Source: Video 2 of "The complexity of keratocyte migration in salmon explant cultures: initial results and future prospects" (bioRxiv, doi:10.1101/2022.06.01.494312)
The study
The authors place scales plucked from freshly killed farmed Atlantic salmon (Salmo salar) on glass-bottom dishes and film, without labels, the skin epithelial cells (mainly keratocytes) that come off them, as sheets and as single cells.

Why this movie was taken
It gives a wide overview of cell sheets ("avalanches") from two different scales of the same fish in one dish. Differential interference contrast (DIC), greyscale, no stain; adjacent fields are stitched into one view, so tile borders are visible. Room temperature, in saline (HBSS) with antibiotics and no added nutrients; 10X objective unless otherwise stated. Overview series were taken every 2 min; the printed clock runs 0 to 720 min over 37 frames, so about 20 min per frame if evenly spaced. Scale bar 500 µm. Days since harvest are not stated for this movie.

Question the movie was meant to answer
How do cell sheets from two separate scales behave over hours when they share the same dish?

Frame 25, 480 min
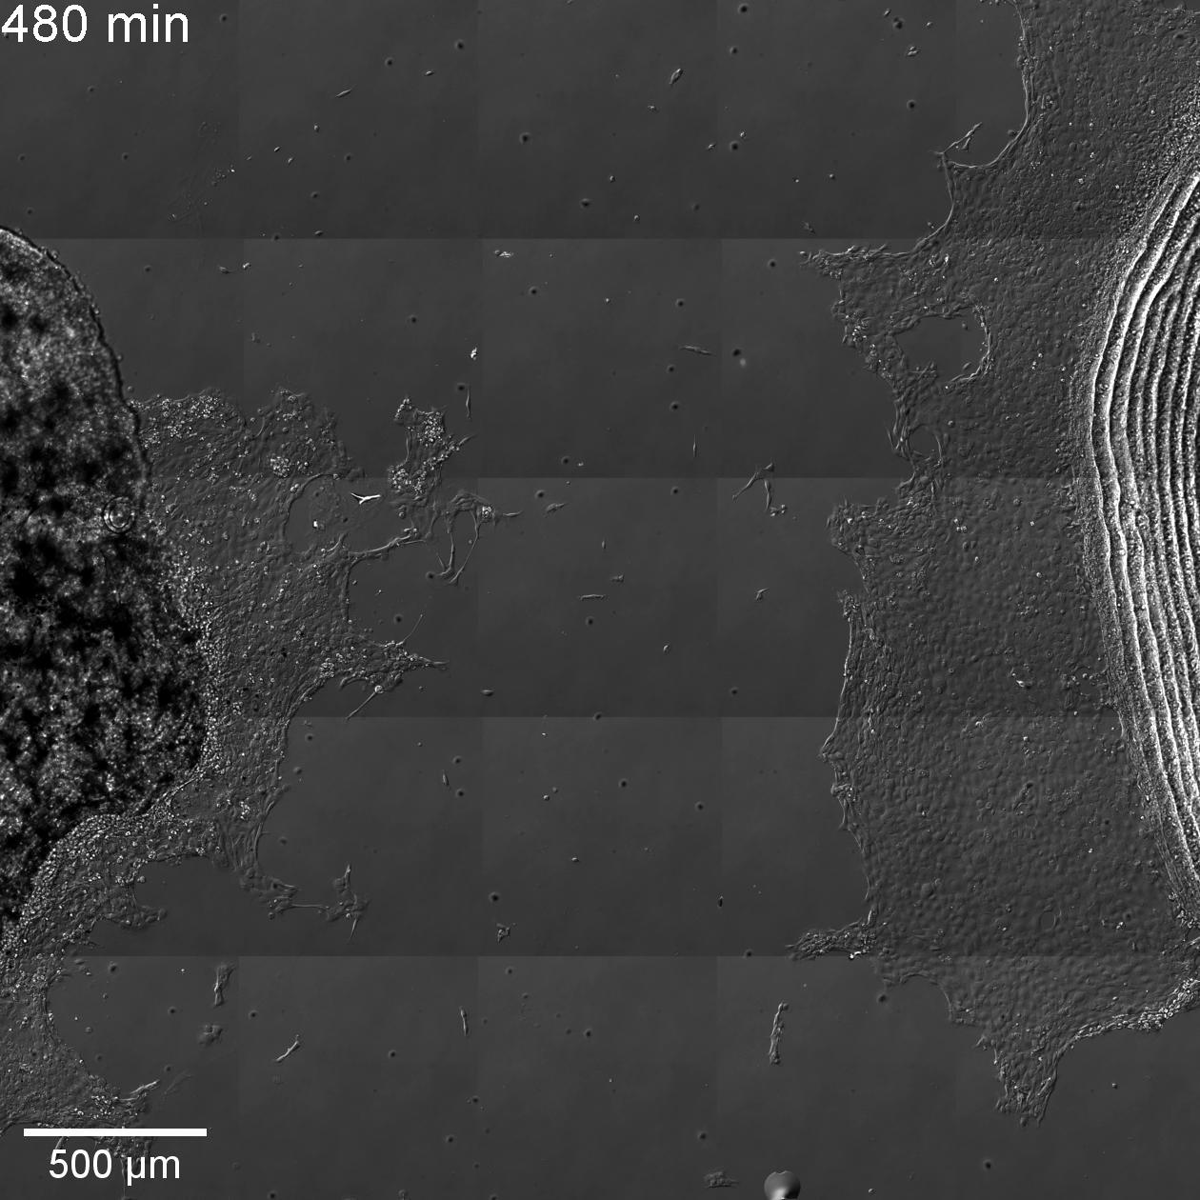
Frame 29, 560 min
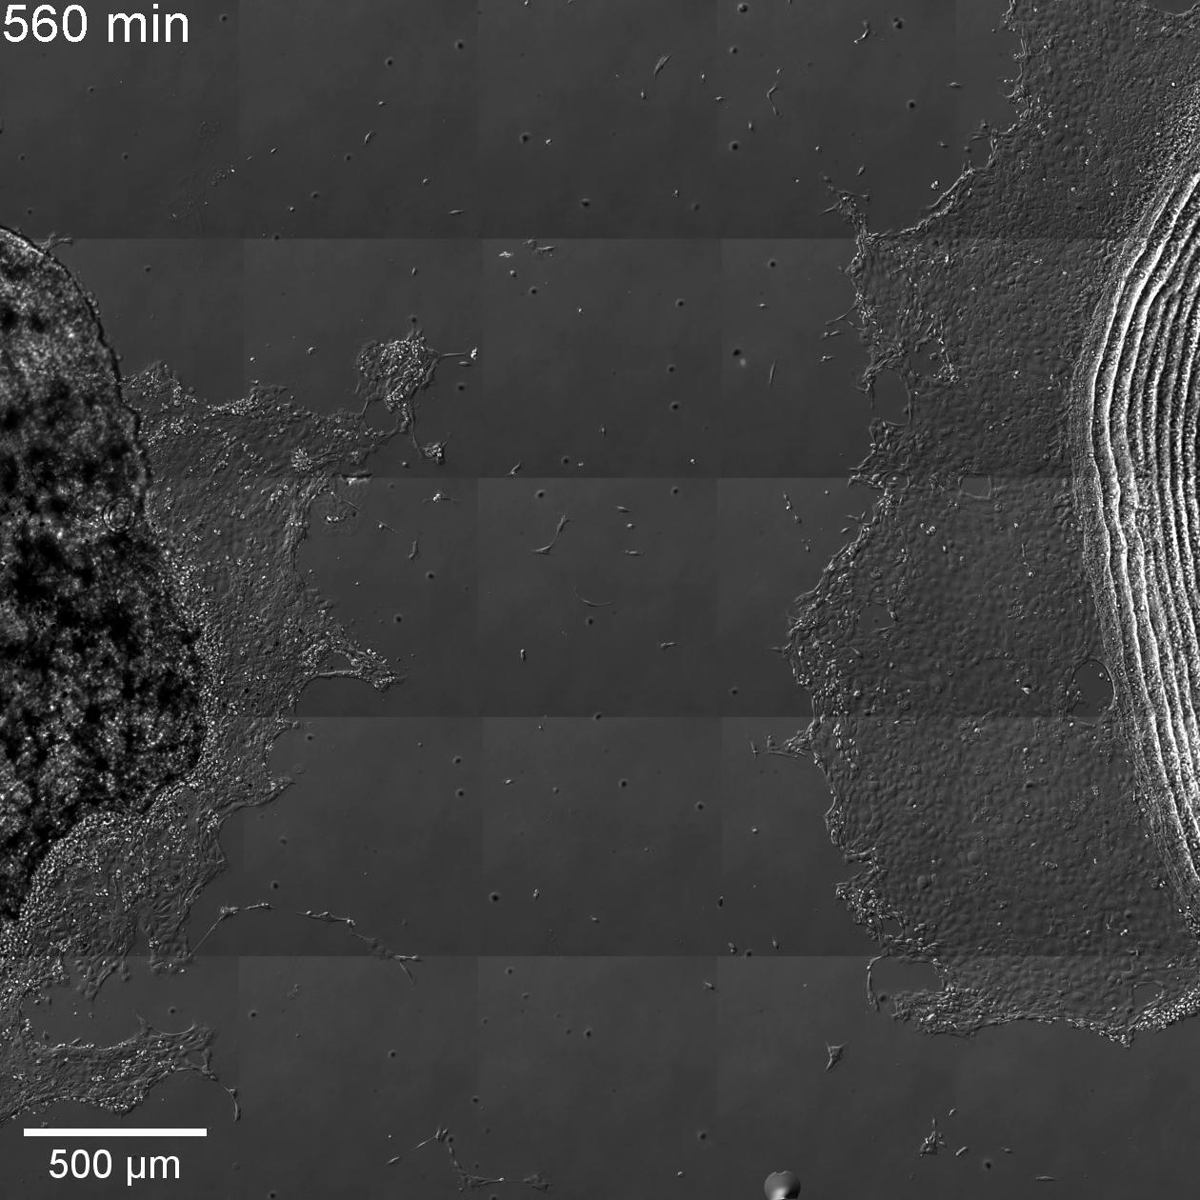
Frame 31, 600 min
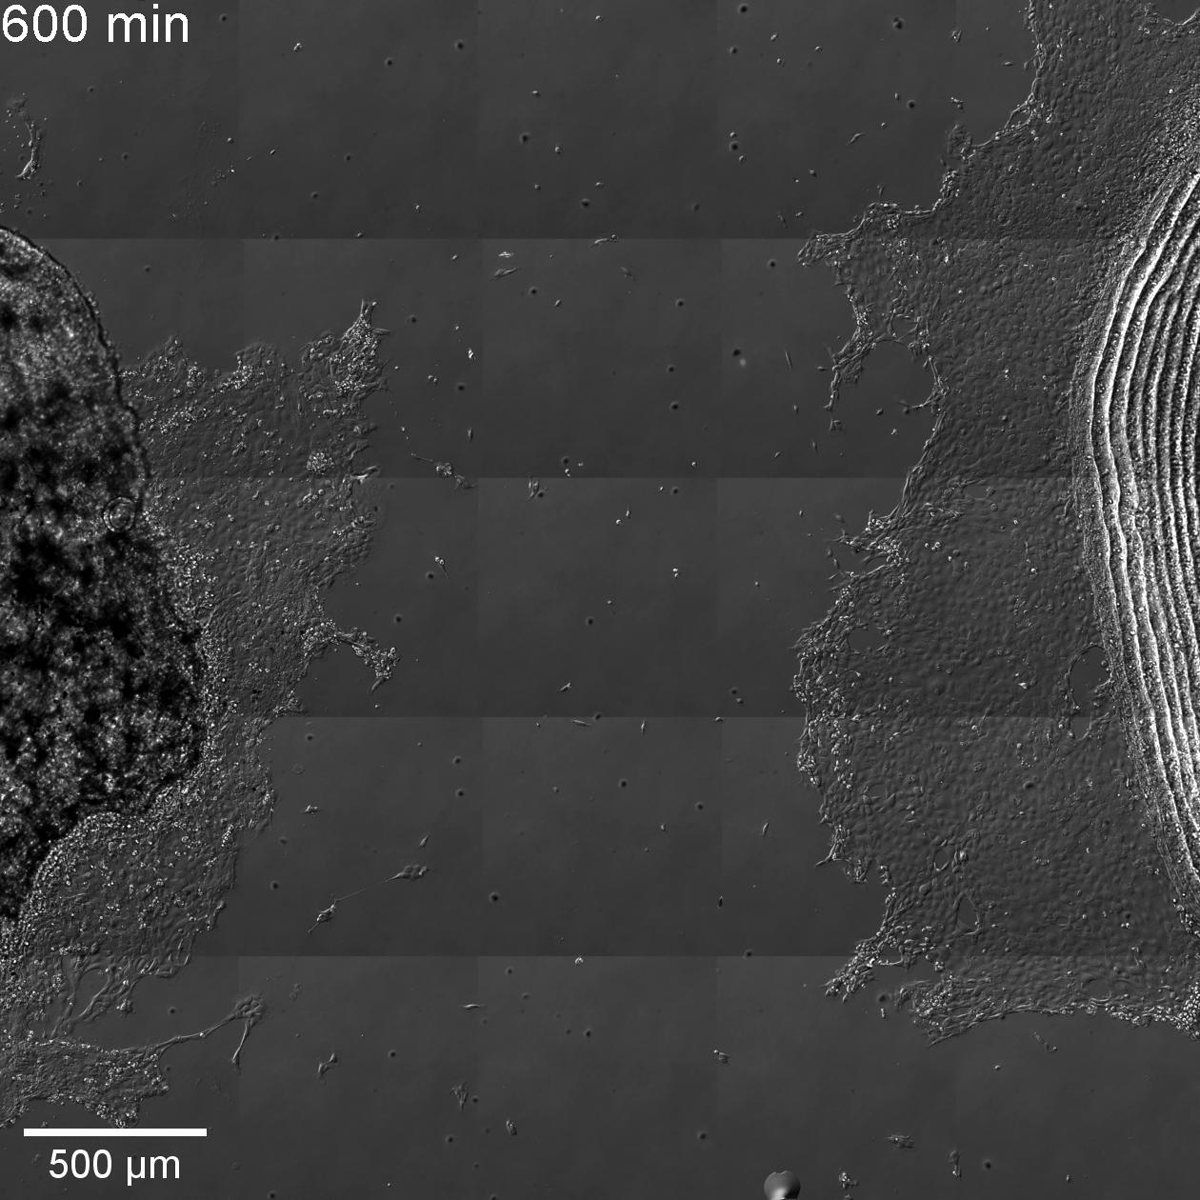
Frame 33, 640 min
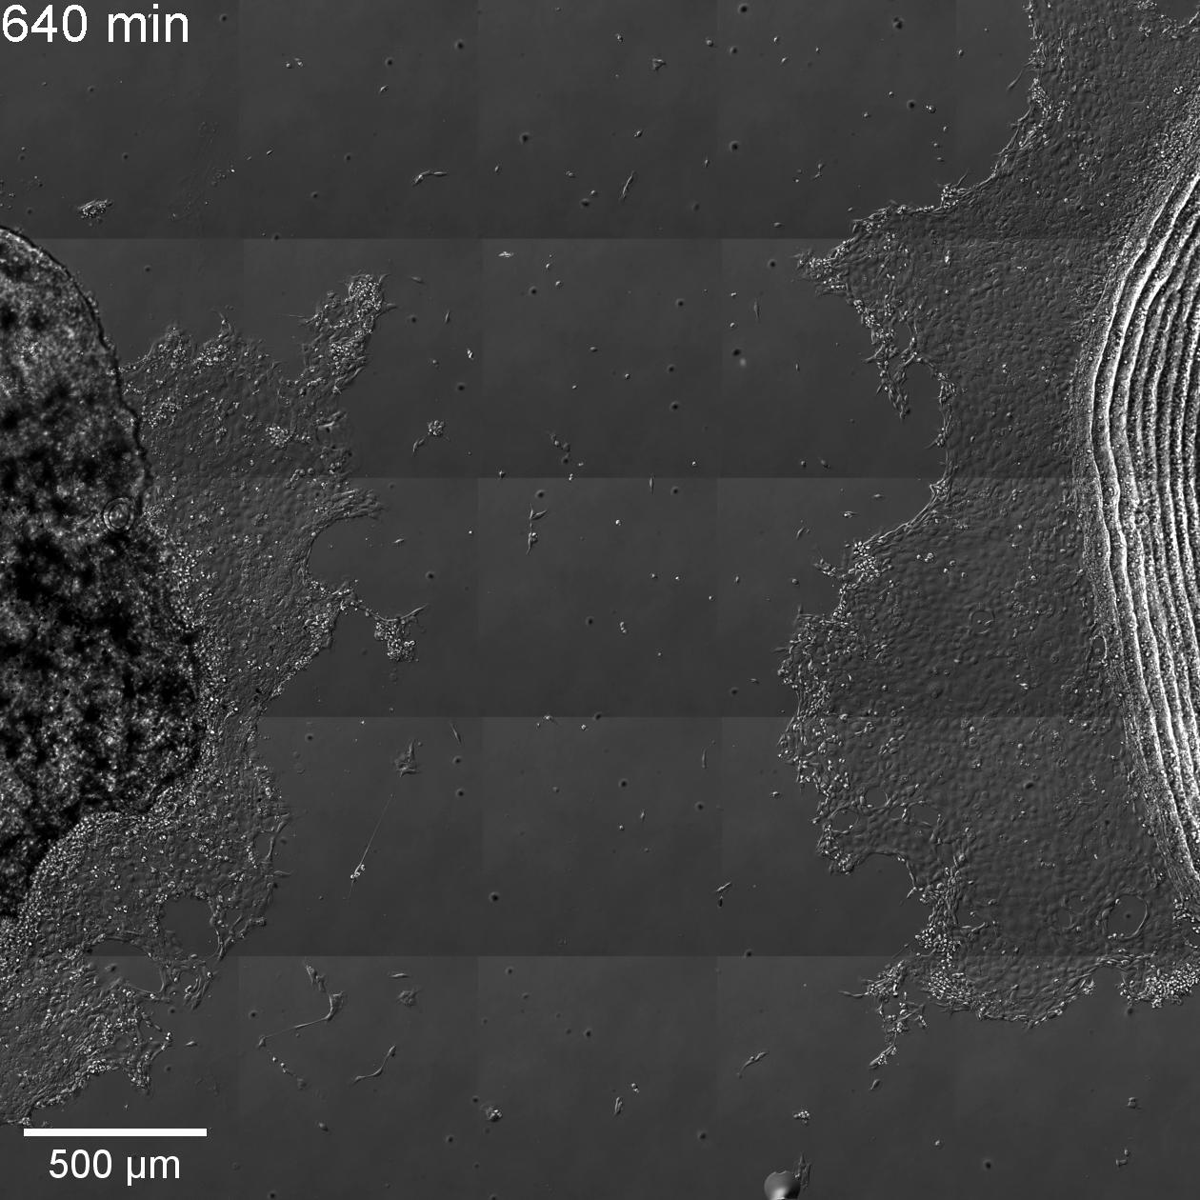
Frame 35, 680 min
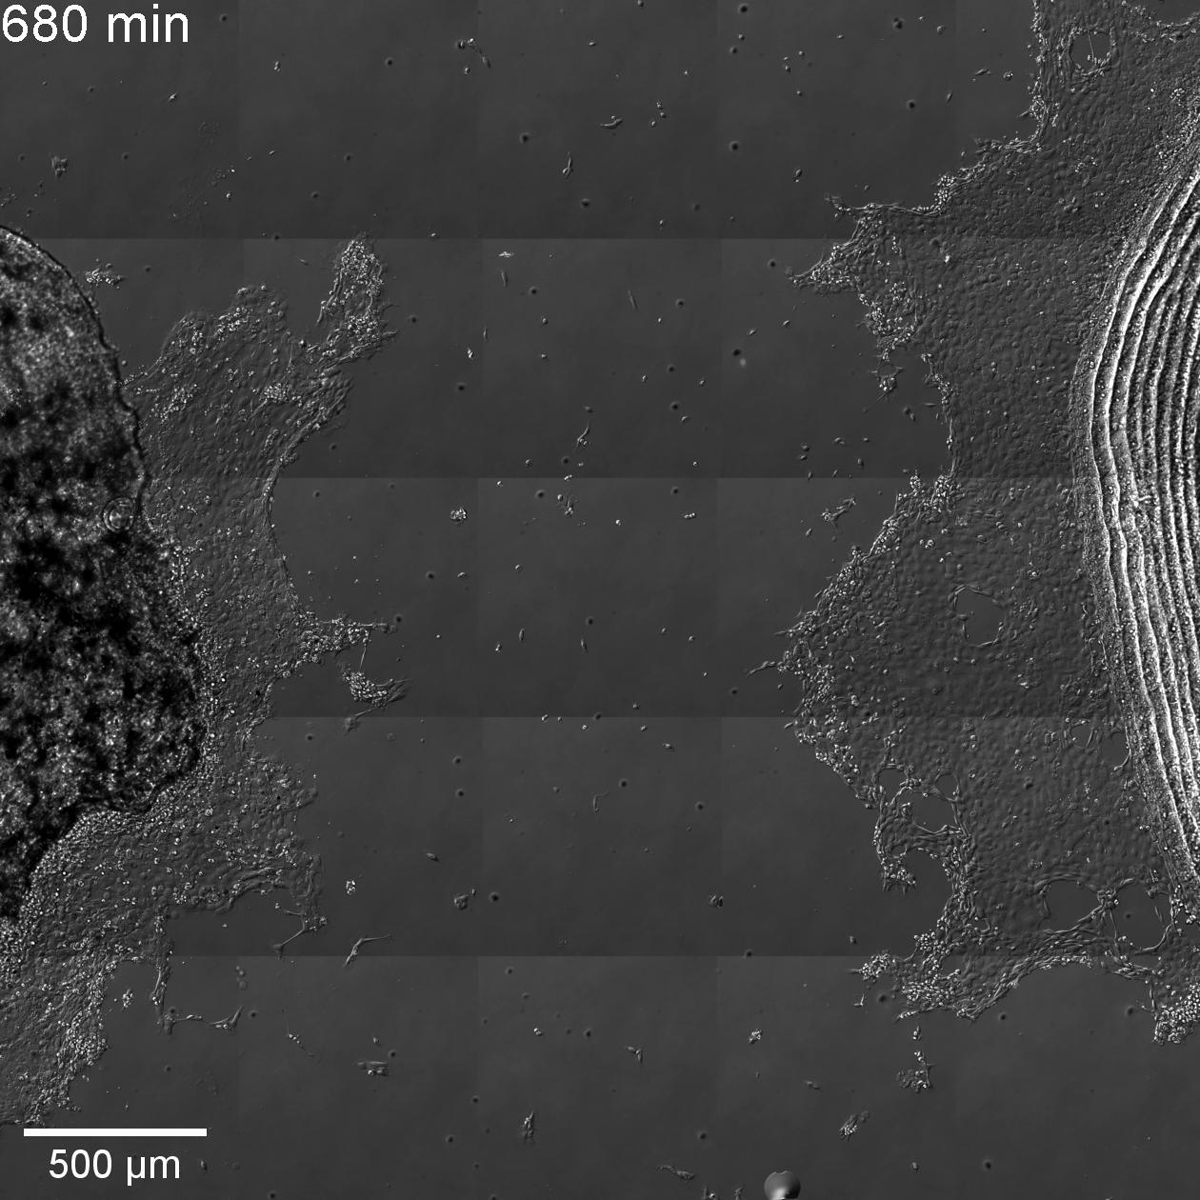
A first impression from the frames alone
Small rounded, high-contrast cells crowd the margins before and during tearing. Seen: the band builds from about 480 min, with spots rising from roughly 220 per mm² at 400 min to 820 at 720 min in the outer 150 µm of the circuli-bearing sheet. It is present while the middle front is advancing at 560 min, so it is not simply cells swept up by retreat. The pigmented scale's wedge carries many bright spots much earlier, so the two sheets differ in timing. Inference: contracted or stressed keratocytes, piled-up rim cells as in a dewetting layer, leukocytes, or cells riding on the sheet.

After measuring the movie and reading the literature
Bright, compact cells crowd salmon skin-sheet edges
In one movie of salmon skin cells, small bright compact cells became about 2.7 times denser along the edge of one sheet in five hours, and dense edge clusters also formed on a single-scale sheet that stayed largely intact, so crowding alone did not foretell tearing in these films.

What is seen. The rim of the circuli-bearing sheet fills with small bright compact cells. Peak density in the outer 80 µm goes from 487/mm² at 400 min to 710 at 480 and 1317 at 720; all detections rise 2.5-fold while area falls 18%. It holds at a stricter threshold. Scale ridges and fixed debris keep almost constant contrast and sharpness, so optics do not explain it. Peaks are a proxy and include edge cables.

What is untested. No tracking, viability dye, marker or height map exists here, so keratocytes, leukocytes and dying cells cannot be told apart, and rounding in place is inferred.

How it begins. The first reader argued that crowding during an advance at 560 min rules out sweeping by retreat. The same front had just folded back, by 464 µm at one row. Tissue packed into a band of elongated cells, and compact cells appeared in that band. Of six adjacent row bins, six crowded during retreat, five thinned during re-advance, and six crowded again by 720 min, five with slight net retreat. These bins are not independent. Over the whole margin, retreat does not predict crowding (rho -0.09 to 0.18, and -0.39 for cumulative retreat to 560 min), which counts against a purely mechanical account. I favour compression and lost spreading at a stalled edge, with a general late decline, at about 55%.

Timing. A lower-right cluster is visible from 300-420 min. The left sheet starts dense, its rim thins to about 640-690 and then climbs to 1108, so it differs in timing but ends with a similar rise.

Does it precede tearing? In this movie spot-rich rim is lost more often late in four of four depth bins, but after allowing for edge shape and clustering the odds ratio is 1.63 (1.00-2.47), with none earlier. New holes show no preference for spot-rich places (36 candidates, p 0.44), though these were not checked singly.

Other movie. Video 1, a single scale, builds marginal clusters above 2000/mm² from under 870 and stays largely intact. Its rim-wide average did not rise, but the margin leaves the frame. Thus clusters occur in three of three sheets, a measured rim-wide rise in two of three. One sheet without a partner shows that a second scale is not required.

In print. Fig. 1 shows such a cluster without comment; the text reports dispersal and cells on top of sheets. Crowded rims are described for de-wetting epithelia. What remains new is the time course in salmon sheets, a modest result.

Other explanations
(1) Dying or stressed cells from unfed saline, light or temperature, about 20%. For: late rise in both sheets, including the interior after about 600 min. Against: the Video 1 sheet stays large and mostly intact to 720 min. No viability test; overlaps with the main reading.
(2) Leukocytes or other cells gathering on top, about 17%. For: uncharacterised cells do move on sheets. Against: no influx seen by eye at 20-min steps, which could easily miss one.
(3) Passive pile-up by retreat with unchanged cells, about 5%. For: 6 of 6 middle bins rise in retreat. Against: 2.5-fold more detections against 18% less area; no whole-margin correlation.
(4) Focus or contrast artefact, about 3%. Against: stable references, two thresholds.

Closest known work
Nearest opened: PMC11378474 (passages read), theory review: crowding at the edge of epithelial monolayers, live extrusion and a 3D rim during active de-wetting. Same: crowded rim at a retracting edge. Differs: not fish keratocytes; our cell height is unknown.
PMC8918985 (passages read): fish-scale sheets contain poorly adherent 'non-sticky' cells. Differs: short-term leader motion, no late rim in passages read.
PMC12462119 (passages read): same kind of salmon culture; immune genes, interstitial leukocytes; no rim dynamics in passages read.
PMC12652764 (passages read): zebrafish keratocyte sheets, MMP activity at the leading edge; no rounded rim in passages read.
PMC3086868 (abstract only): single keratocytes on low-adhesion substrate are small and round.
Left as new: only the measured time course of such a rim in salmon explant sheets.

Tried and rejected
Focus or contrast drift: rejected. Whole-margin lag of crowding on retreat: null. Rim spots predict loss: strong when matched for depth, borderline after edge shape and clustered resampling, absent earlier. Hole nucleation at spot-rich sites: null. Video 1 distance zones: no rise, unreliable as the margin leaves the frame; a local-density map was then used, a choice made after seeing the first result. First segmentation script gave no output. Spots could not be linked across 20-min gaps. 'Advancing at 560 min, so not swept up by retreat' is rejected: that front had just retreated, and crowding fell in 5 of 6 bins as it re-advanced.

